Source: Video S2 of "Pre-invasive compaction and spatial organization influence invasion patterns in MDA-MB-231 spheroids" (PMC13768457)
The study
The authors grow spheroids of the human triple-negative breast cancer line MDA-MB-231 in a commercial basement membrane extract assay and film them to ask why the invasion patterns reported for this system vary so much. About 3,000 cells per well are seeded in Spheroid Formation ECM in ultra-low attachment round-bottom wells and left for 72 h; Invasion Matrix (basement membrane extract plus collagen) is then added.

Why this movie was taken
It is the full-length record of a spheroid shown only over a short interval in a main figure, chosen because a peripheral aggregate of loosely associated cells lies beside the main spheroid. Phase contrast, 4x objective, no fluorescent marker; single panel showing most of one well. 46 frames, about 2 h apart (123 min in the figure), about 92 h in all. Ten focal planes were taken per time point; which is shown is not stated. No clock or scale bar is visible.

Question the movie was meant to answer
How do the peripheral aggregate, the main spheroid and the surrounding matrix change over time, and where?

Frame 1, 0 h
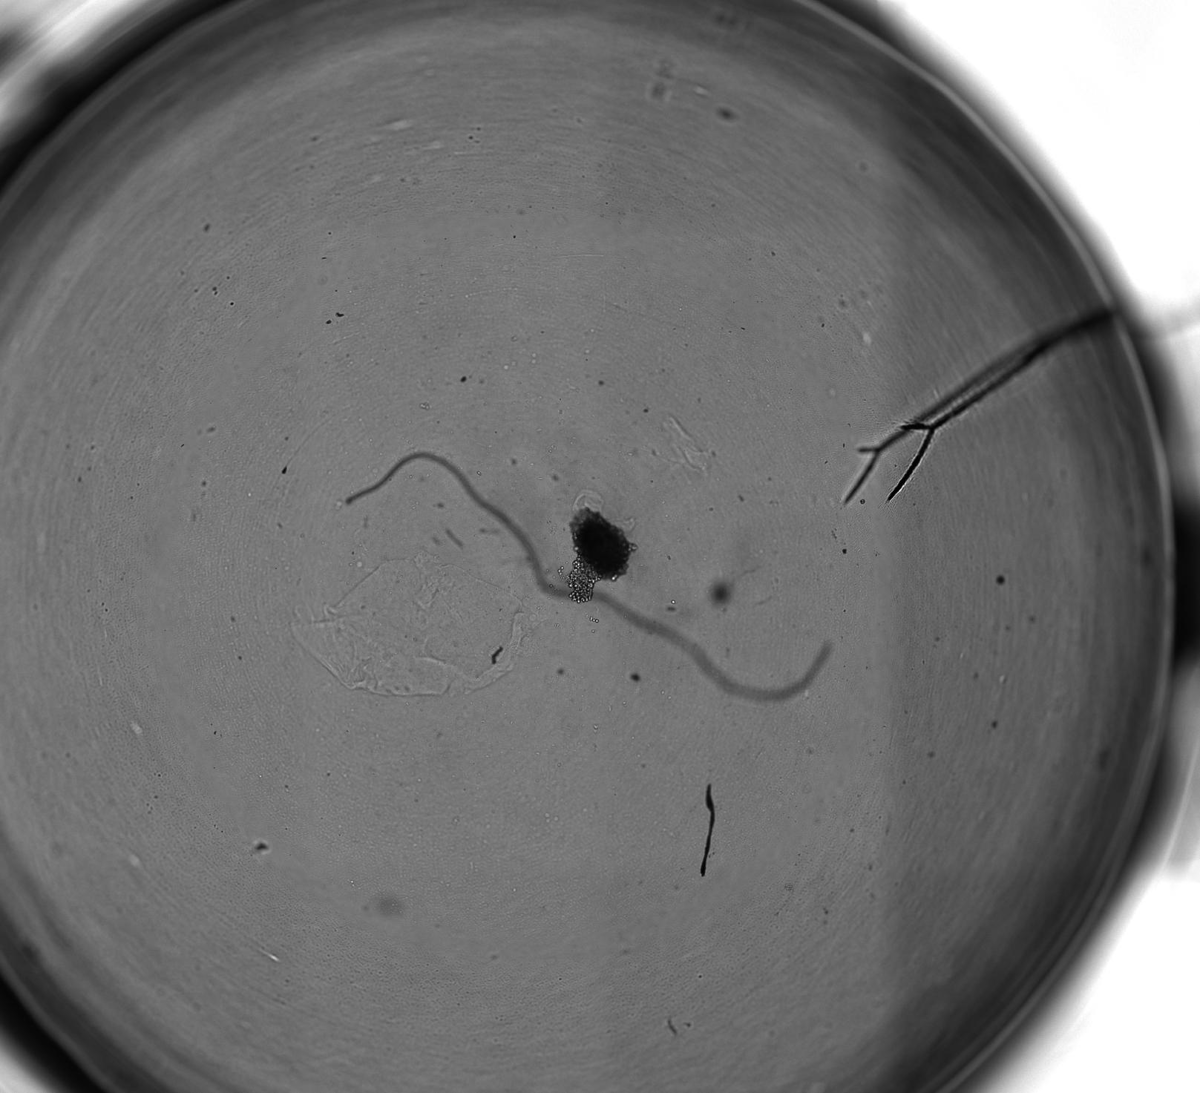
MDA-MB-231 cells are mesenchymal-like, with little E-cadherin, so in other work they pack poorly by cadherin adhesion alone and depend on integrin binding to added matrix to form a compact spheroid. Here, the 72 h of assembly has left two populations: a dense, slightly oval main spheroid, opaque because many cell layers block the light, and beside it a small cluster whose rounded cells can still be told apart, so they are probably only weakly attached to each other. Basement membrane extract with collagen should now surround both. It offers integrin ligands and fibres that cells can pull on, remodel or degrade as they migrate, so the film asks whether the loose cells merge, disperse or invade differently from the compact mass, and whether the gel deforms.

At this point invasion has not visibly begun: the spheroid's edge is bumpy with rounded cells, and no elongated cells or strands extend into the matrix. The gel itself is nearly transparent, so its tension can only be read from what moves in it. The long curved filament passing by the aggregate and the forked line at the well wall are far too large to be cell protrusions. They are probably fibres or scratches, and any that are embedded in the gel could report matrix displacement.

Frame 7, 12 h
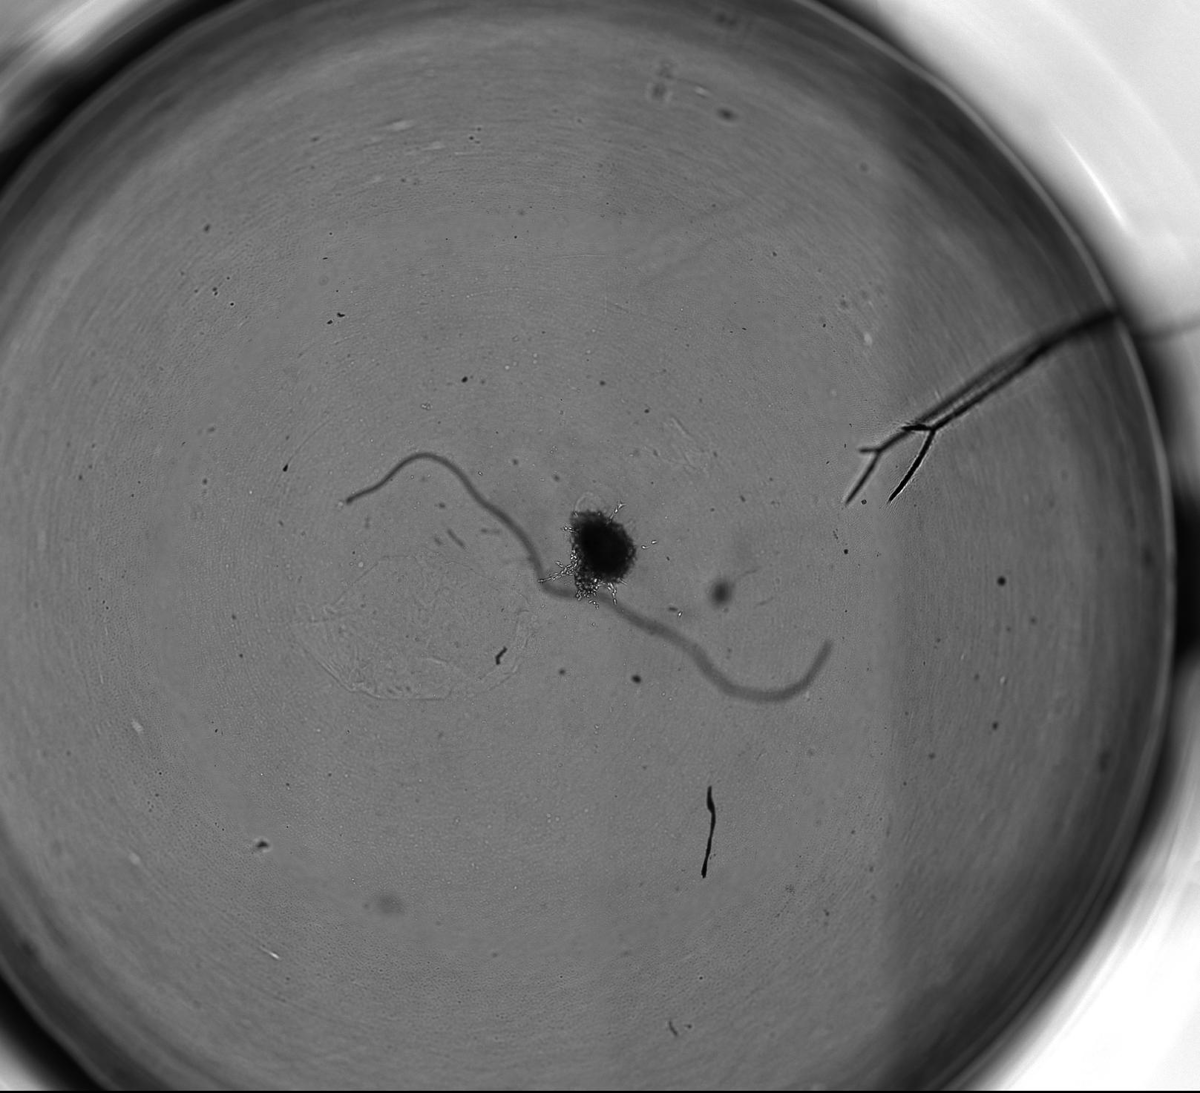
The loose aggregate first contracts, then leads invasion. Over the first 6-8 h it draws together before any strand forms: its free pole retreats by about 25-30 µm toward the main spheroid, its cells become harder to tell apart, and separate round cells beside it close in and join it. Actomyosin contraction within the cluster probably does this, helped by cells pulling on shared matrix.

From about 6-8 h its cells switch from round to spread and elongated. The longest strand leaves the aggregate's flank and another emerges from the cleft between aggregate and spheroid, while the pole furthest from the spheroid bears only short spikes. The cells have probably engaged collagen and basement membrane ligands through integrins and, being weakly held by neighbours, can polarise more easily than cells packed in the sphere. The main spheroid stays close to its original size, but its far rim now has one short strand, fine spikes and a few cells just outside, so it is invading too, less far.

The long filament and the forked line have not been pulled inward. A small hooked particle about 290 µm from the aggregate, with no cells near it, has crept about 7 µm toward the cells, near the limit of measurement, so matrix pulling may be starting on this side.

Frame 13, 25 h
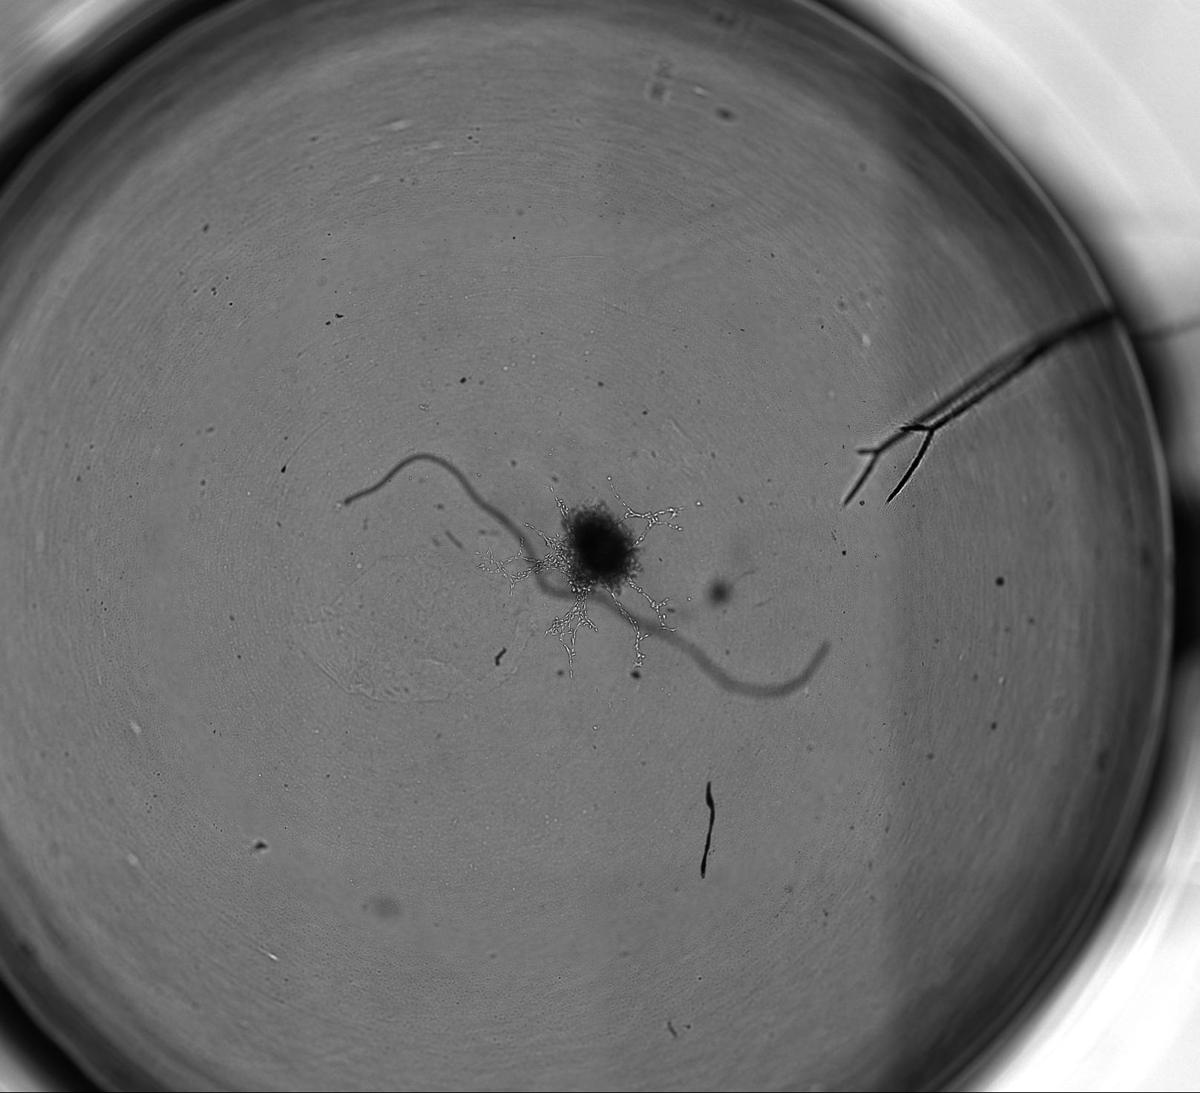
Invasion has spread from the aggregate to most of the spheroid's rim. Branching strands of cells now radiate from several sides, the longest reaching roughly 200-280 µm past the rim, a little more than one spheroid diameter. They lengthen progressively over these 13 h, too far for division alone, so migration is probably the main driver. Many look like beaded chains rather than smooth sheets, which suggests that leader cells open or align tracks, by proteolysis and traction, and followers use them. A few rounded cells lie beyond the strands and may have detached.

The aggregate is no longer a distinct cluster. Some of its cells have probably joined the spheroid, while others feed the large branches on that side, where growth remains densest. Its early lead is narrowing as the spheroid's own cells send out strands on the opposite side. The spheroid's edge has loosened into a fuzzy cell layer around a still opaque core.

The hooked particle on the aggregate's side has now moved about 11 µm toward the cells, although the nearest strand is still more than 100 µm away. Force is therefore probably reaching it through the matrix; in other tumour spheroids collagen contraction also precedes invasion (PMC4896628, PMC4791242). The filament shows no inward pull and strands cross it undeflected, so it probably lies in another plane.

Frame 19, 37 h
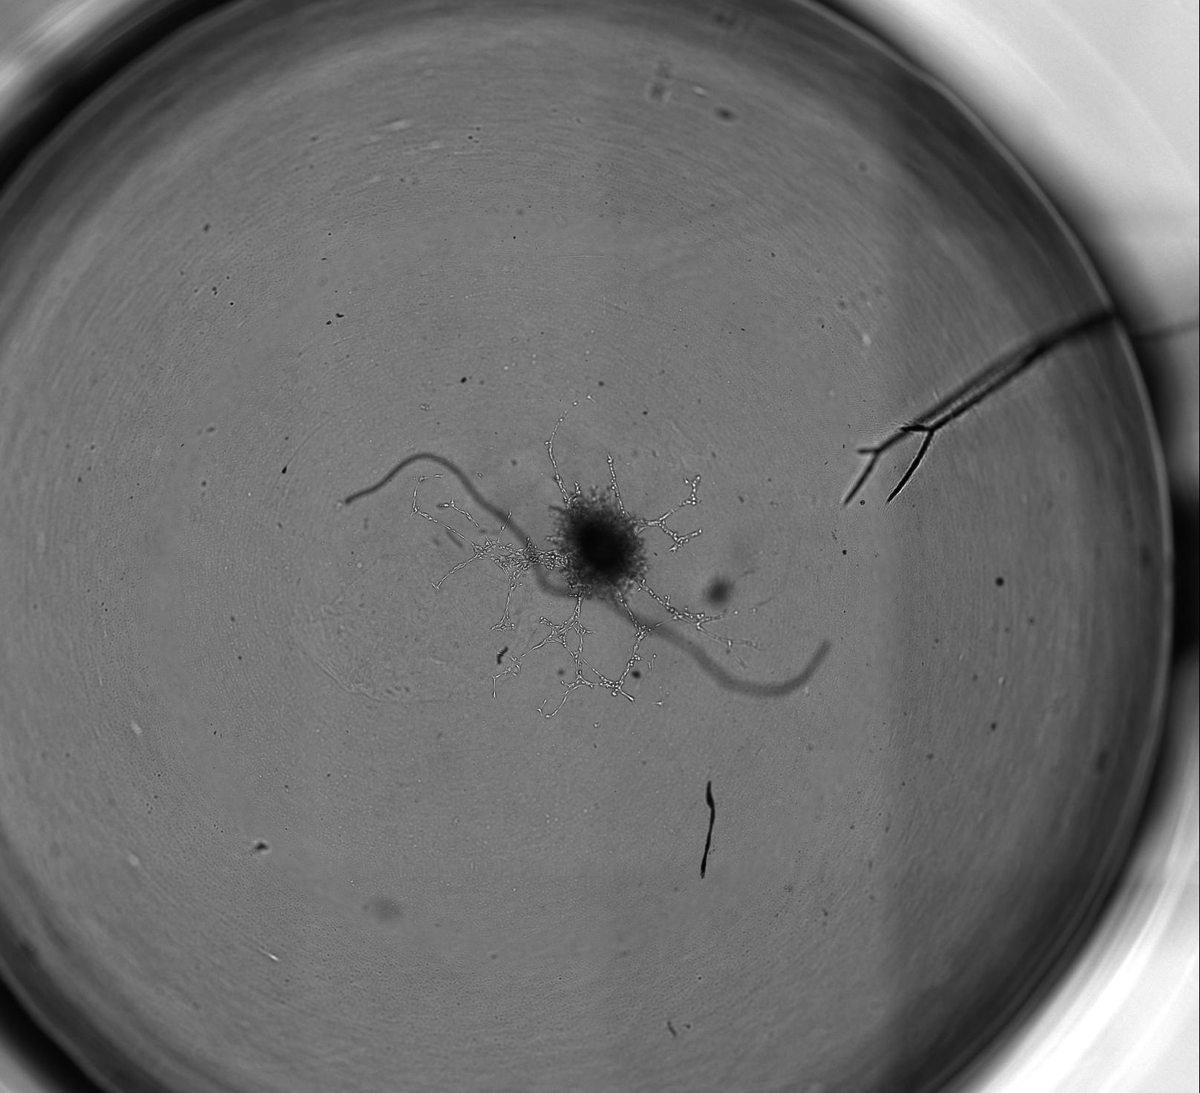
Invasion is now extending and branching on tracks the cells laid down earlier, while new strands open from the spheroid's own rim. The main branches present at 25 h keep their roots and much of their layout while their tips advance. This fits persistent paths, probably cleared by proteolysis and traction, that followers keep using. On the former aggregate's side the furthest cells are now about 350-400 µm from the rim, roughly two starting spheroid diameters, and this side is pulling ahead again; some cells form short chains with no visible link to the spheroid, so they have probably detached or their connection lies out of focus. Long strands now also rise from the upper rim.

Beneath the spheroid, two branches bend sideways and appear to meet, making a loop. Cells may be following each other's tracks or tension-aligned fibres, though overlap in depth could look the same.

The spheroid's fringe has widened into densely packed radial spikes around a still opaque core, so many more rim cells are loosening and moving outward. The hooked particle has moved about 14 µm in all, and invading cells reached its side only at about 33-35 h, so most of this shift came before contact. The filament and forked line remain still, giving no sign that the whole gel contracts.

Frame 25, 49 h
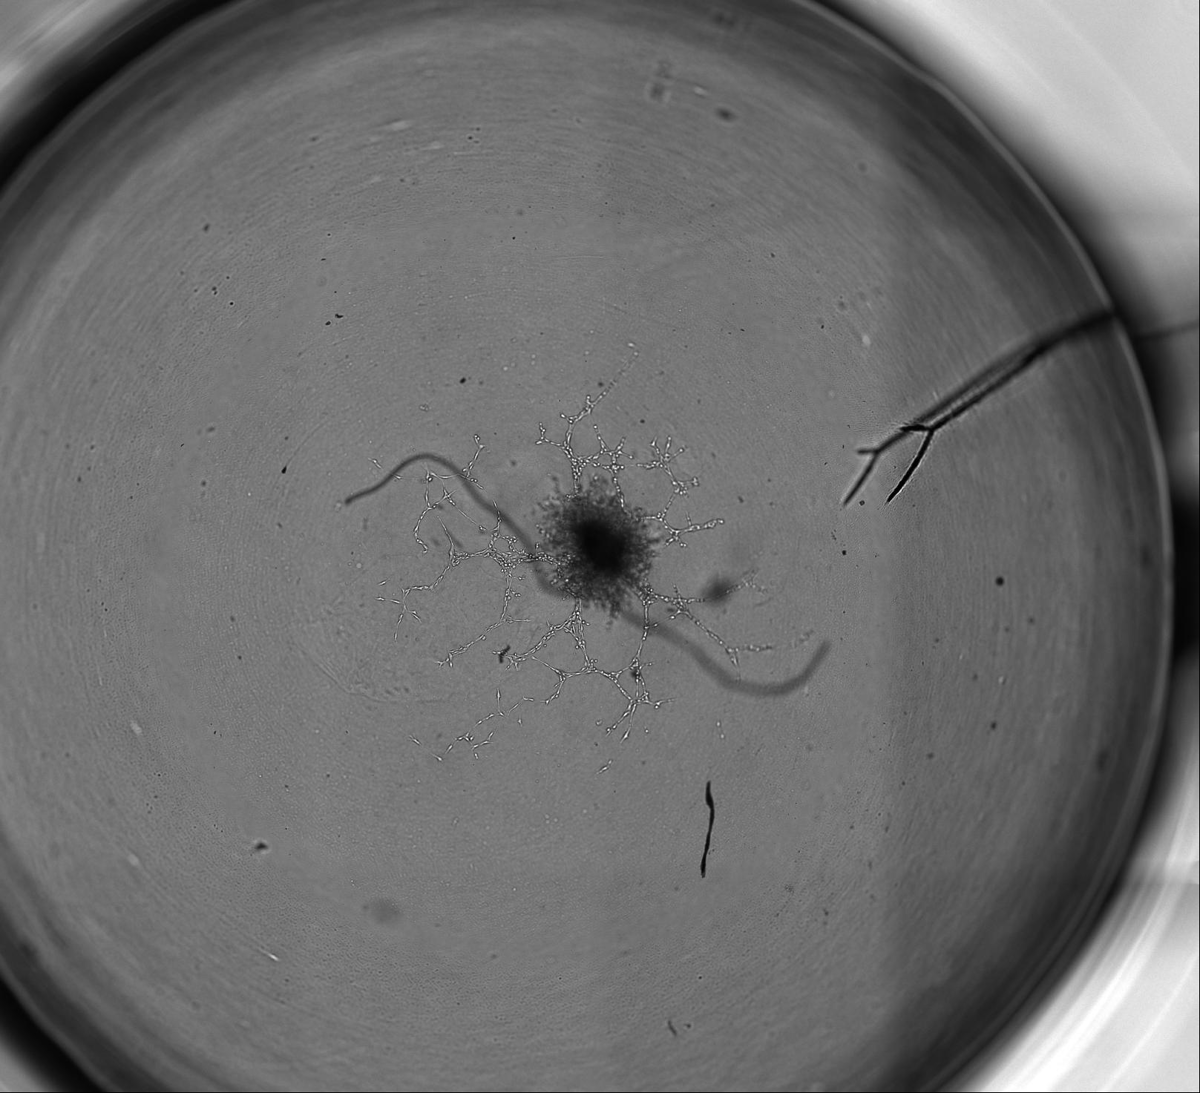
The tumour cells keep feeding an outward, branching network. Invasion is now all-round but clearly uneven: since 37 h the furthest cells have advanced by roughly 250 µm on the former aggregate's side and about 130 µm on the opposite side, and they now lie about 750 µm from the spheroid's centre against about 540 µm. The aggregate's side therefore still leads, and by more than at 25 h. At many tips the chains break into separate, often elongated cells. These have probably outrun their followers, as expected when cell-cell adhesion is weak.

The loop beneath the spheroid has persisted and sprouts new branches, which favours real shared tracks over chance overlap in depth. Above the spheroid, neighbouring strands put out side branches that meet at about 45-49 h, making the first cross-links there. The longest upper strand keeps its outward route while its base straightens, and the opposite rim's branches are rearranged, so chains also shift and open new routes.

The spheroid's fringe of radial cells has widened around its opaque core, so the rim is still supplying invaders; division may help replenish it. The hooked particle, now with cells against it, has moved faster, to about 23 µm in all and toward the spheroid. Local pulling thus continues, by the matrix or by direct contact, while the filament stays put.

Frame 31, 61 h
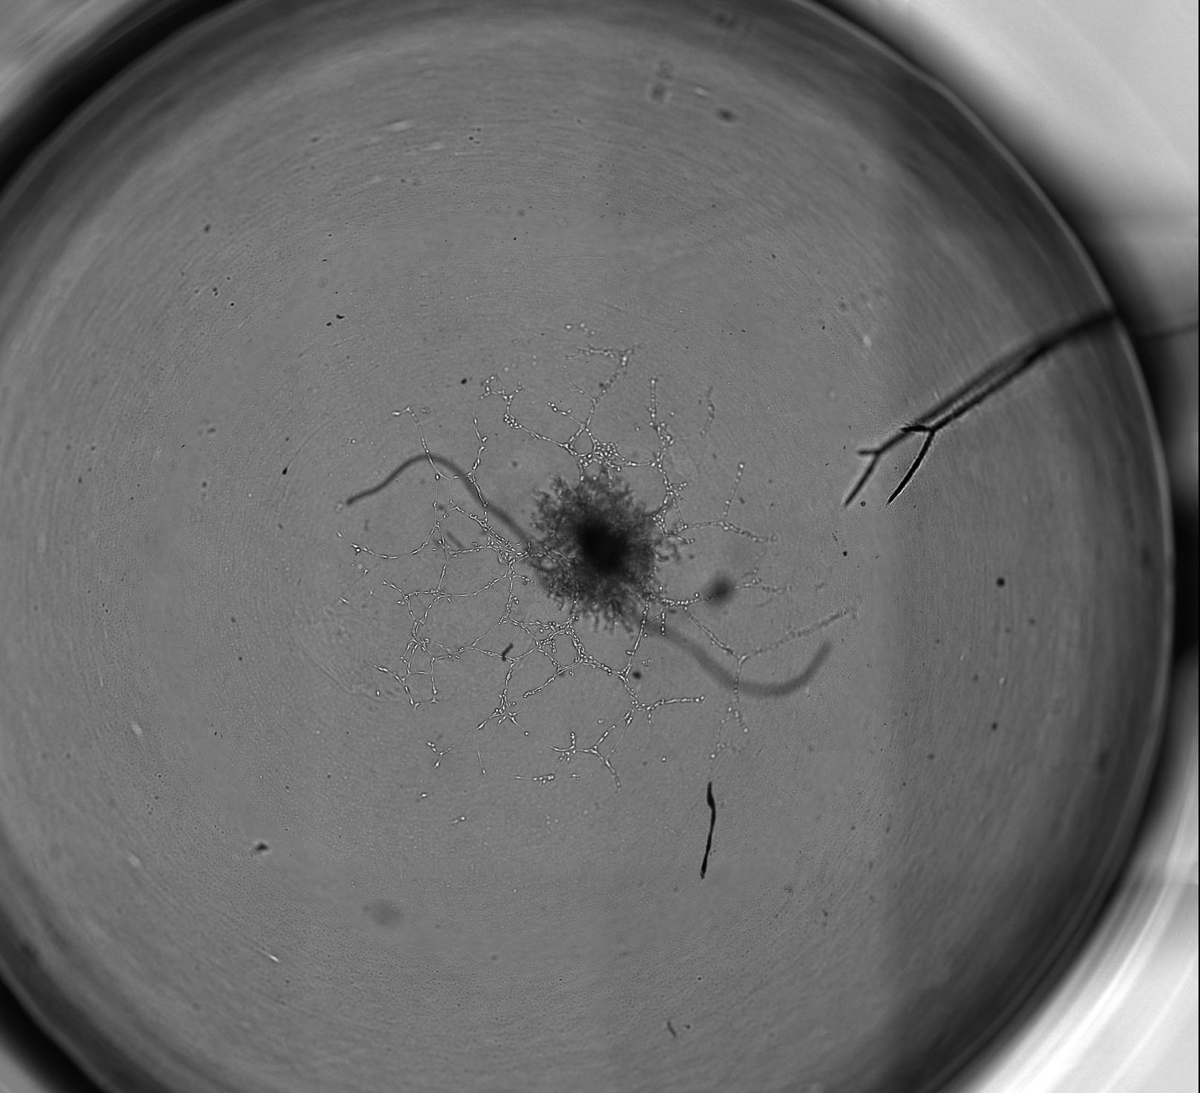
The invading cells are now filling in the network more than pushing it outward. On the former aggregate's side, directly outward from where it lay, the front gains little, and along the flanks the furthest cells advance by roughly 70-100 µm, less than in the previous interval. On that side and beneath the spheroid, neighbouring chains now appear joined into several loops, and the earlier loop persists. Traction probably aligns the matrix between nearby strands and guides cells across, though overlap in depth could mimic some junctions.

Some shorter sectors are catching up. On the side opposite the aggregate, one strand forks around 55 h and both arms lengthen, while new chains rise from the upper rim. Outer paths stay changeable: the long lower chain has been replaced by rearranged branches and isolated groups, so cells beyond the stable inner tracks probably exchange partners or detach.

The spheroid's fringe is broader, with distinct radial spikes around the opaque core, so loosening continues. The hooked particle has been drawn on to about 29 µm from its starting place while chains join close beside it, so local pulling or dragging continues on this side. The filament remains in place, so there is still no sign that the whole gel contracts.

